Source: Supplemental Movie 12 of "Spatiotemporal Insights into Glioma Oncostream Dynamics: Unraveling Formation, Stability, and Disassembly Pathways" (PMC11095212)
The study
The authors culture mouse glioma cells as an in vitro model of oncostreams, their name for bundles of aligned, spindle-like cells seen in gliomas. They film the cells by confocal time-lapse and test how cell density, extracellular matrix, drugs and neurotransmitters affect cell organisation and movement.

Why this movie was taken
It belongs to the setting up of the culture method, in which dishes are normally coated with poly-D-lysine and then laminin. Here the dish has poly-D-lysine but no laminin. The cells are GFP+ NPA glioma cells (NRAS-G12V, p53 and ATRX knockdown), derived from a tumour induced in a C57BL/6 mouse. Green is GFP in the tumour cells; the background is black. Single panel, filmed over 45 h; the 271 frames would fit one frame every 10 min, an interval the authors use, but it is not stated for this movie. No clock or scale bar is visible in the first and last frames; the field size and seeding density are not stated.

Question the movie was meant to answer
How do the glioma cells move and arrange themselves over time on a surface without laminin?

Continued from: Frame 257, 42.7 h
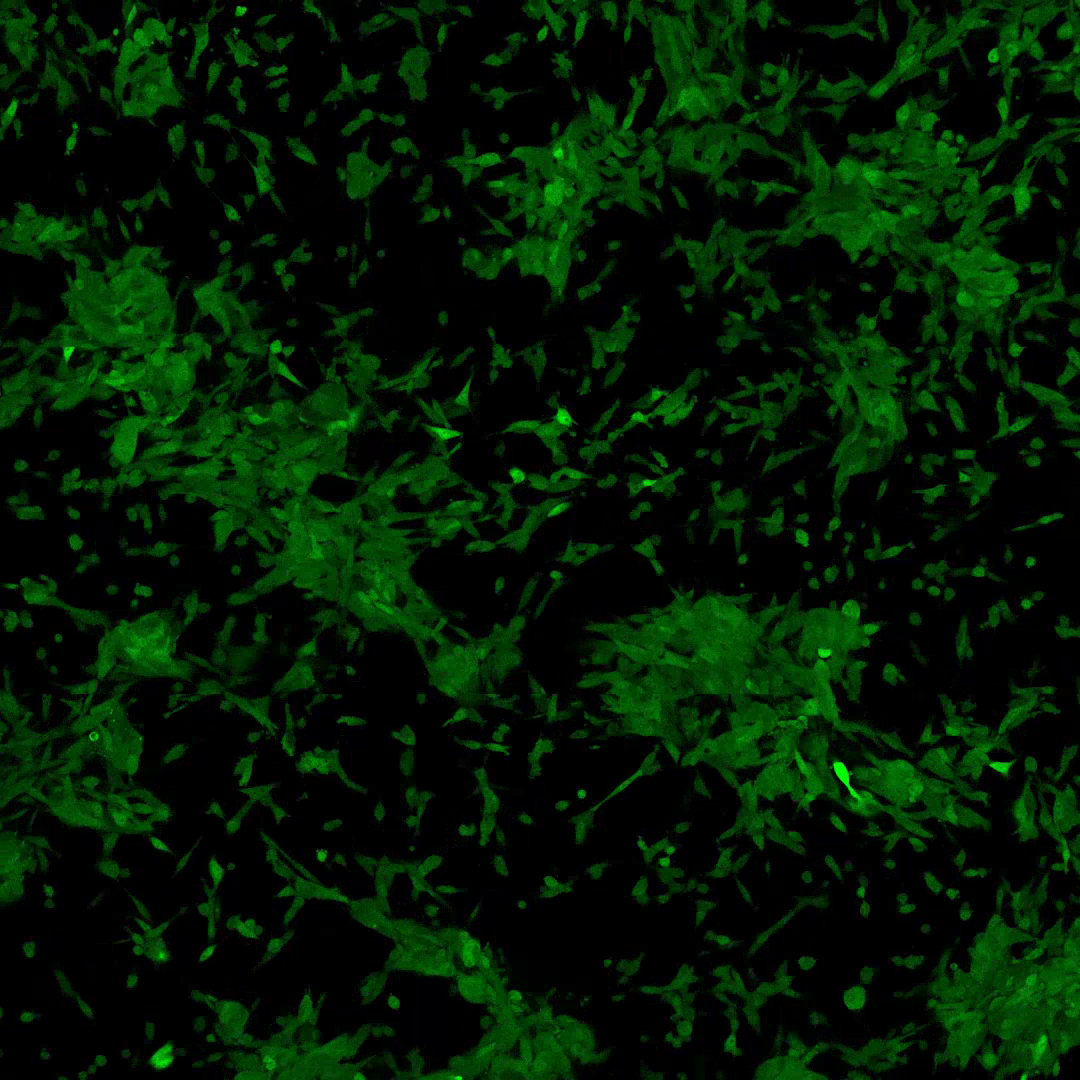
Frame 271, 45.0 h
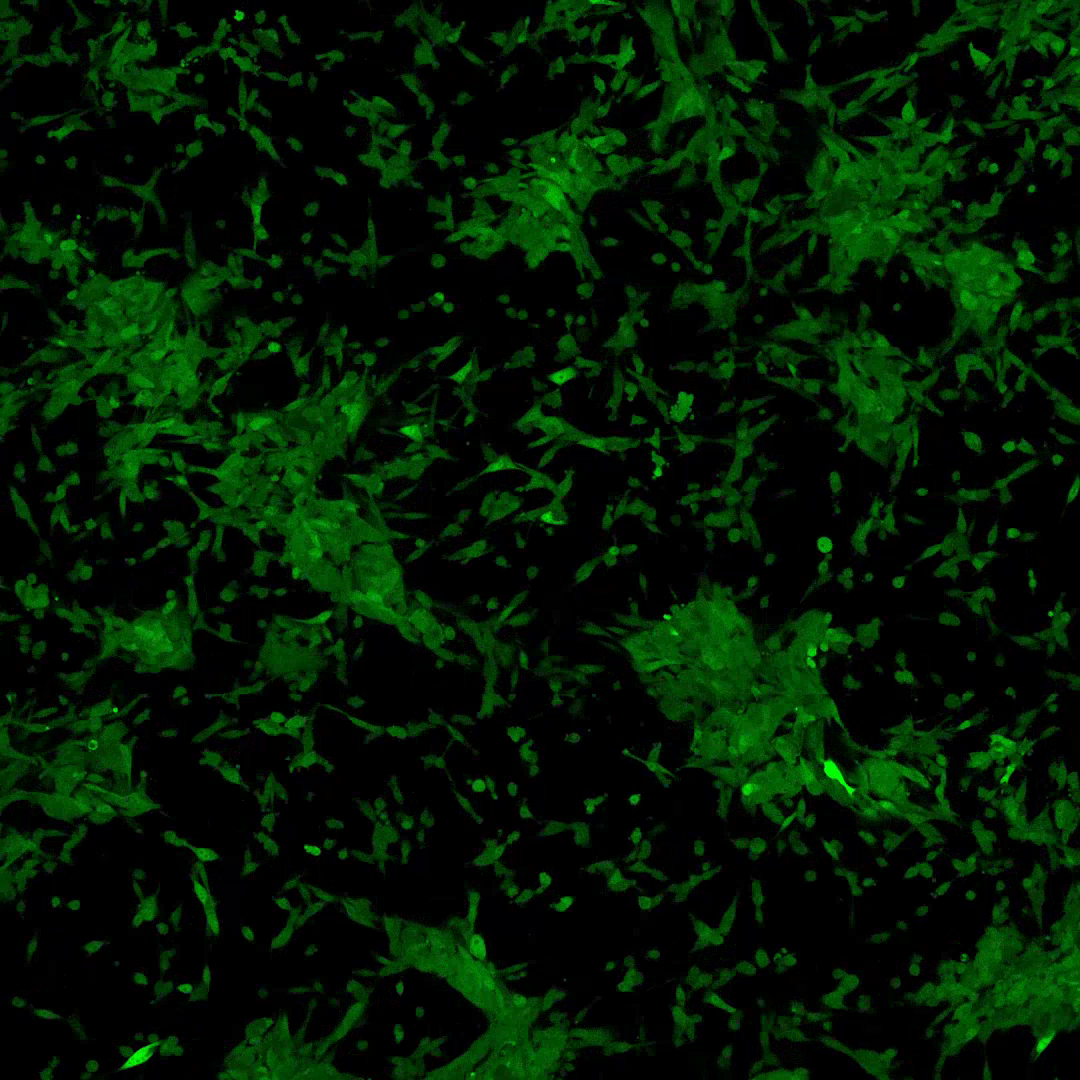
Without supplied laminin, the glioma cells end the movie as separate patches among many isolated cells, rather than forming one stream. Coverage settles near 41% and densely filled regions cover only about 13% of the field, while isolated cell-sized bodies are roughly three times as numerous as at 31–32 h. The remaining patches are brighter, as expected if cells thicken and pile up. The central-right patch gradually draws in its spiky left side until its edge is steeper, which fits actomyosin tension overcoming adhesion there, though crawling inward could contribute. The diagonal mass is partly splitting: a gap opens between its upper and central parts from about 43.5 h.

The dim body near the left-hand patch is again a defined cluster with processes, so any lift-off was partial or reversible.

Another bright cell in the central-right patch becomes irregular and blebbed by 43.5 h and a spray of small bodies by 43.8 h, probably by apoptosis. Above it, a lobed bright cell rounds into a sphere at 43.8–44.0 h and is two touching bodies from 44.2 h, favouring division, though fragmentation is possible. Between patches, spindles run roughly parallel near 44 h, then join branching chains, so alignment remains local.

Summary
Glioma cell arrangement here appears to depend on three competing forces: grip on the surface, cohesion between neighbours and actomyosin contraction. GFP shows only cell shape and position, so these forces are inferred.

At 0 h the cells were round, alone or in small clumps. Scattered spindles appeared from about 2.3 h, but rounded cells still dominated at 11 h, when cells were most restless. By 17–23 h flattened, tapered cells took over, probably as adhesions and perhaps self-made matrix accumulated, and cells divided. Individual cells repeatedly elongated and rounded up again, so grip stayed reversible.

From about 25 h joined patches formed, linking most cells into a loose network by 28 h. Cells moved less as they joined it, and coverage kept rising, from about 17% early on to a peak of 61% near 33 h. Then the network opened: bridges broke, gaps widened, and some patches snapped back within ten minutes. Coverage fell to 41% by 45 h, leaving compact patches separated by many single cells and short branching chains. Several bright cells fragmented after 37 h, probably dying.

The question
Without laminin, the glioma cells attached slowly, elongated, changed places, joined into a network and then broke up into patches. Movement was not constant: it increased as cells polarised, peaked around 8–11 h, and fell by about 28–32 h as neighbours held cells together. Spindles aligned only locally and briefly, along bridges and patch edges (local alignment rose modestly after 31 h, most around 39–40 h), and no lasting field-wide stream formed. The frames at 0, 17, 31, 38.2 and 45 h show the sequence from round to spread, networked, breaking up and finally clustered cells.

The movie answers the descriptive question clearly for this one field, but only partly for movement: most cells were not tracked individually, and early shifts may include passive drift. In the authors' 24-hour Supplemental Movies 1 and 2, presumably on the usual laminin coating, coverage rose to the end without break-up; cells aligned strongly in the high-density one and hardly in the low-density one. That fits laminin preventing the break-up, but those dishes began much fuller with spread cells, so density and time may also matter.

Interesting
1. Spreading reversed into retreat only after about 33 h, once most cells were linked. In smooth-muscle sheets, contraction tears holes that widen like "dewetting", leaving clusters, and myosin inhibition slows this (PMC10008632). The reversal is clear, the mechanism moderately likely; cell death, or cells lifting out of focus, could also remove area, since GFP in the imaged plane fell by about a fifth. Test it with traction force microscopy, image stacks, myosin inhibition, cadherin blocking and graded laminin.

2. Grip appeared only after hours. Cells may lay down their own laminin or fibronectin, or use serum proteins; slow recovery from dissociation is an alternative. The delay is clear, the cause a guess. Stain matrix over time, omit serum, block integrins, or reseed fresh cells on surfaces cleared of earlier cells.

3. Very GFP-bright cells burst into small bodies at about 37.7, 40.8 and 43.5–43.8 h, inside or beside dense patches. Apoptosis is likely, but any link to crowding or high GFP is uncertain, since dim deaths are easily missed. Use a caspase reporter and a nuclear marker, then compare death rates by local density and GFP level.

